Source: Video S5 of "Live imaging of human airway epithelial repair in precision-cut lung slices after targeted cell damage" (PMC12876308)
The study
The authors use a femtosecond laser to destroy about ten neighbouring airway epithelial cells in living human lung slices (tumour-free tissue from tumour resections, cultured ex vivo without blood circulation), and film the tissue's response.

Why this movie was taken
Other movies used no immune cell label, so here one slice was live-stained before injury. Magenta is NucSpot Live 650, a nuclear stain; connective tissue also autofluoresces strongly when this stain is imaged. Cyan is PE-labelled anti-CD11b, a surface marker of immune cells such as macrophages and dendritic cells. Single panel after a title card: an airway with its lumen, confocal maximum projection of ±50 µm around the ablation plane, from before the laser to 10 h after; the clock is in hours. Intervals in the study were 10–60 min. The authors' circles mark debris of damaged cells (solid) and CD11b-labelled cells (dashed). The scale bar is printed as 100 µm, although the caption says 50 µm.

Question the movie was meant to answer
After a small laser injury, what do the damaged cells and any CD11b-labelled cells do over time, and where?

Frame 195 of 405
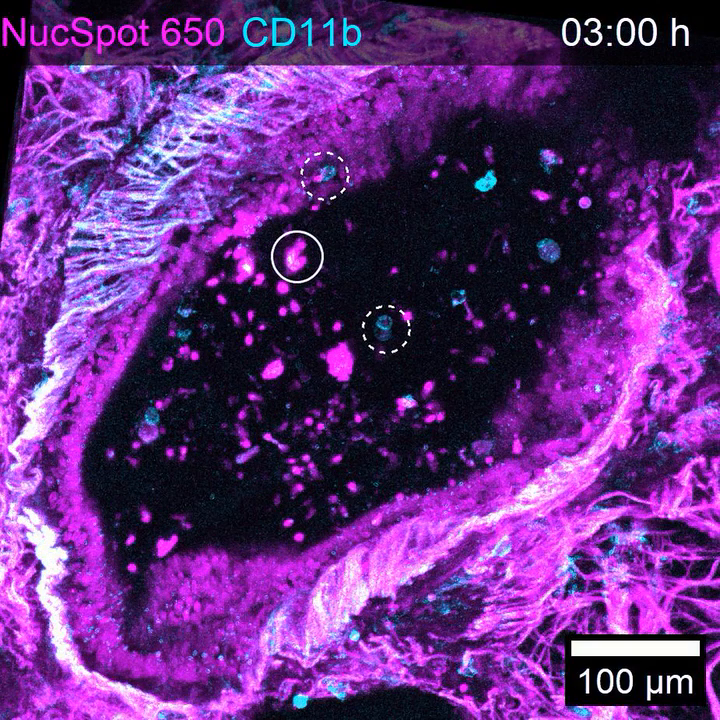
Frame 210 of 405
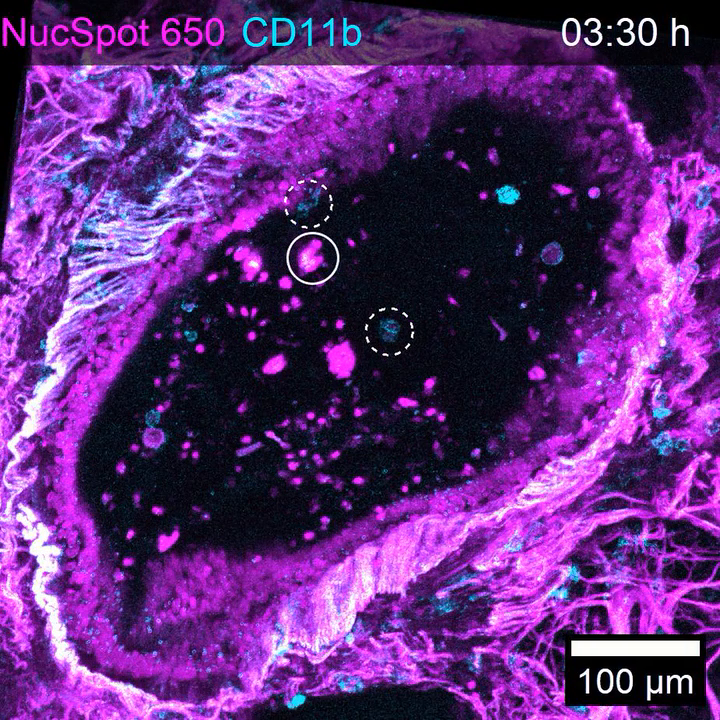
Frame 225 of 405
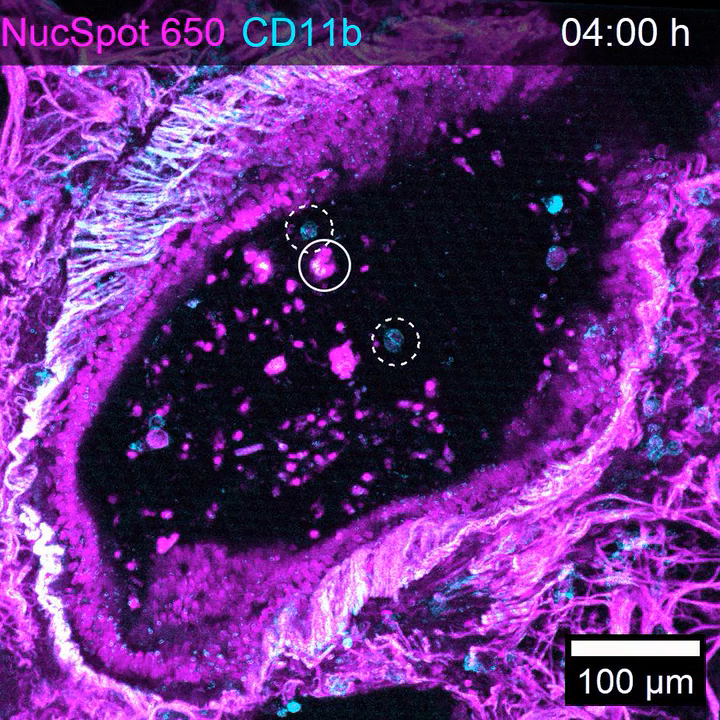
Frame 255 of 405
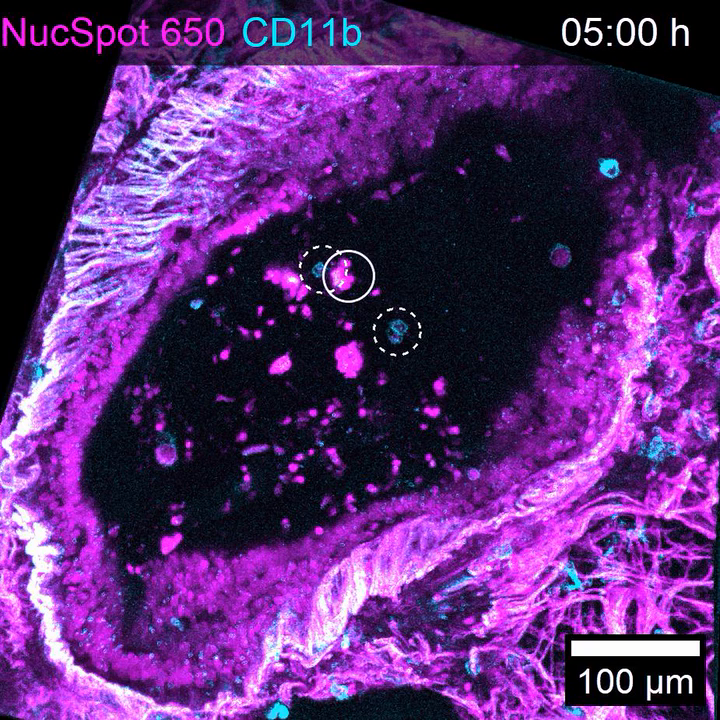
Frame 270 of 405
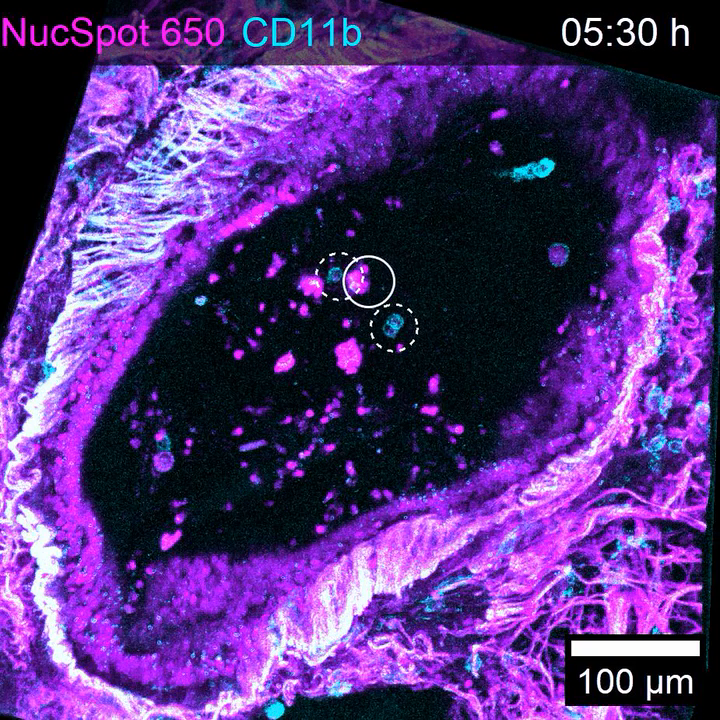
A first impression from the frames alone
The clump travels through a nearly frozen field of debris, as if the lumen holds a gel with one mobile strand. Seen: from about 3:30 to 6:30 h the largest luminal body shifts by only a few micrometres on the printed scale, and its smaller companion also stays put to about 8 h. A small CD11b-labelled body near the injured wall stays within roughly 5 µm from 4:30 to 8:00 h. The clump and adjoining fragments meanwhile move tens of micrometres past them. The largest body starts moving only around 7:00 h, once fragments have gathered against it. Established: free bodies in liquid would sediment or drift together, and lung slices are commonly made by filling airways with agarose, though the background does not say this was done here. Inference: residual agarose or mucus gel may hold most debris while a cohesive strand pulls the clump. This would change the reading of slow transport and restrict how phagocytes reach debris.

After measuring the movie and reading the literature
Shed cell clumps travel through near-still airway debris
In one human lung slice, two clumps of dead cells shed from a laser wound creep 66 and 94 micrometres across the airway in three hours while about half of the older debris that could be followed barely moves, and one large resting body starts to travel only after a clump reaches it; what holds the rest in place was not tested.

What holds the debris cannot be tested in this movie: there is no depth information and no stain for mucin, DNA or agarose. The motion itself is real.

A small laser wound sheds dead cells into an airway already holding debris. From 3.5 to 6.5 h the circled clump moves 66 µm and a second, uncircled wound clump 94 µm, while the largest luminal body moves 8 µm. The largest body and its companion keep their spacing to within about 3 µm per axis. From 5.0 to 6.5 h, 61 of 90 other detections could be followed (11 by chance), and 54% of these stayed within 5 µm. 'Nearly frozen' is therefore true of about half the followed debris, and only between about 3 and 8 h; before and after, it is rearranged, perhaps partly by tilt or refocusing.

The first reader's single strand is not what is seen. The two clumps change their separation from 49 to 38 µm. It is the second one that reaches the largest body between 6.0 and 6.5 h; the joined mass then moves and splits. That is one event. When I tested whether clumps generally drag their surroundings, they did not: bodies 20-40 µm away moved no more than those over 80 µm away (3.1 against 3.2 µm per half-hour), and within 20 µm there were too few matches, pointing if anything the other way. This speaks against a continuous gel, but suits both a weak patchy support and a plain difference in depth.

Lungs were filled with 2% agarose and then washed, and other papers say agarose stays in slices, so remnants are plausible. Other slices show mucus growing from the wound (S1) and Hoechst-positive loops and a stalk on dead cells (S3), but no strand to the wall is visible here. The still field repeats in none of four other movies; S3's debris looks mobile by eye, though my automatic measure there was inconclusive.

Fig. S2 shows the clump's path and the stationary bodies, yet the paper discusses only attraction of CD11b cells, n=1. Selective carriage by mucus threads is known in pig trachea. What remains is a modest caution: the clump itself travels, so its meeting with CD11b-labelled cells is not by itself proof of attraction. The original z-stacks would be the first test.

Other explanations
1. Depth: still bodies rest on a surface and the clumps pass at another height in the ±50 µm projection, about 32%. For: no z data; neighbours 20-40 µm away undisturbed. Against: the second clump joins the largest body and they move on together, one pair only.
2. CD11b-labelled cells drag the clumps, about 13% as main cause. For: two labelled cells lie beside the circled clump by 6-7 h. Against: both clumps were already moving at 3.5-4.5 h, and the faster second clump has no marked cell on it.
3. First reader's version, residual 2% agarose or gel filling the lumen with one mobile strand, about 8%. For: lungs were filled with 2% agarose and only washes follow. Against: two clumps with changing separation cross mid-lumen, no drag on neighbours, rearrangement before 3 h and after 8 h.
4. Registration, tilt or refocus, about 7%. For: field is largely replaced at 8.5-9.0 h, patches shift. Against: neighbours in the same frames differ by tens of µm.

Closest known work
Nearest: PMC8620232 (opened at passages). Mucus threads from goblet cells in pig trachea gather into assemblies that collect particles; some beads drift with gravity while others are carried, and bundles move slower than beads. Same: sticky structures carry some particles and not others. Different: ciliary transport on a tracheal surface over minutes. Left as new: one instance, over hours, of wound clumps crossing a mostly still debris field in a human slice, mechanism unknown.
PMC12889467 (opened at passages) and PMC10228656 (opened at passages): agarose is retained in slice airspaces/alveoli and stiffens tissue. Neither passage treats motion of luminal debris.
PMC3458805 (opened at passages): mouse slices filled with 2% agarose, dendritic cell motility; passage does not treat luminal debris.
PMC9060506 (search opening only): elastic mucus strands stall and recoil disks in CF pigs; different disease, species and scale.

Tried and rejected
Entrainment as a general rule: tested by distance to the clumps and not supported; kept as one event. First displacement map was contaminated by the drawn circles, repeated on magenta excess with forward-backward checks. Loose single-step matching gave counts near its control in both S5 and S3; only the S5 under-5-µm fraction, which exceeds its control from 1.5 to 8.0 h, is used. Strand search at high gain: short faint threads among debris, none linking clumps to wall. Searches for luminal agarose holding debris and for DNA tethers from dead airway cells found no paper. Cannot be run here: z position, beads, mucin/DNA/agarose staining.

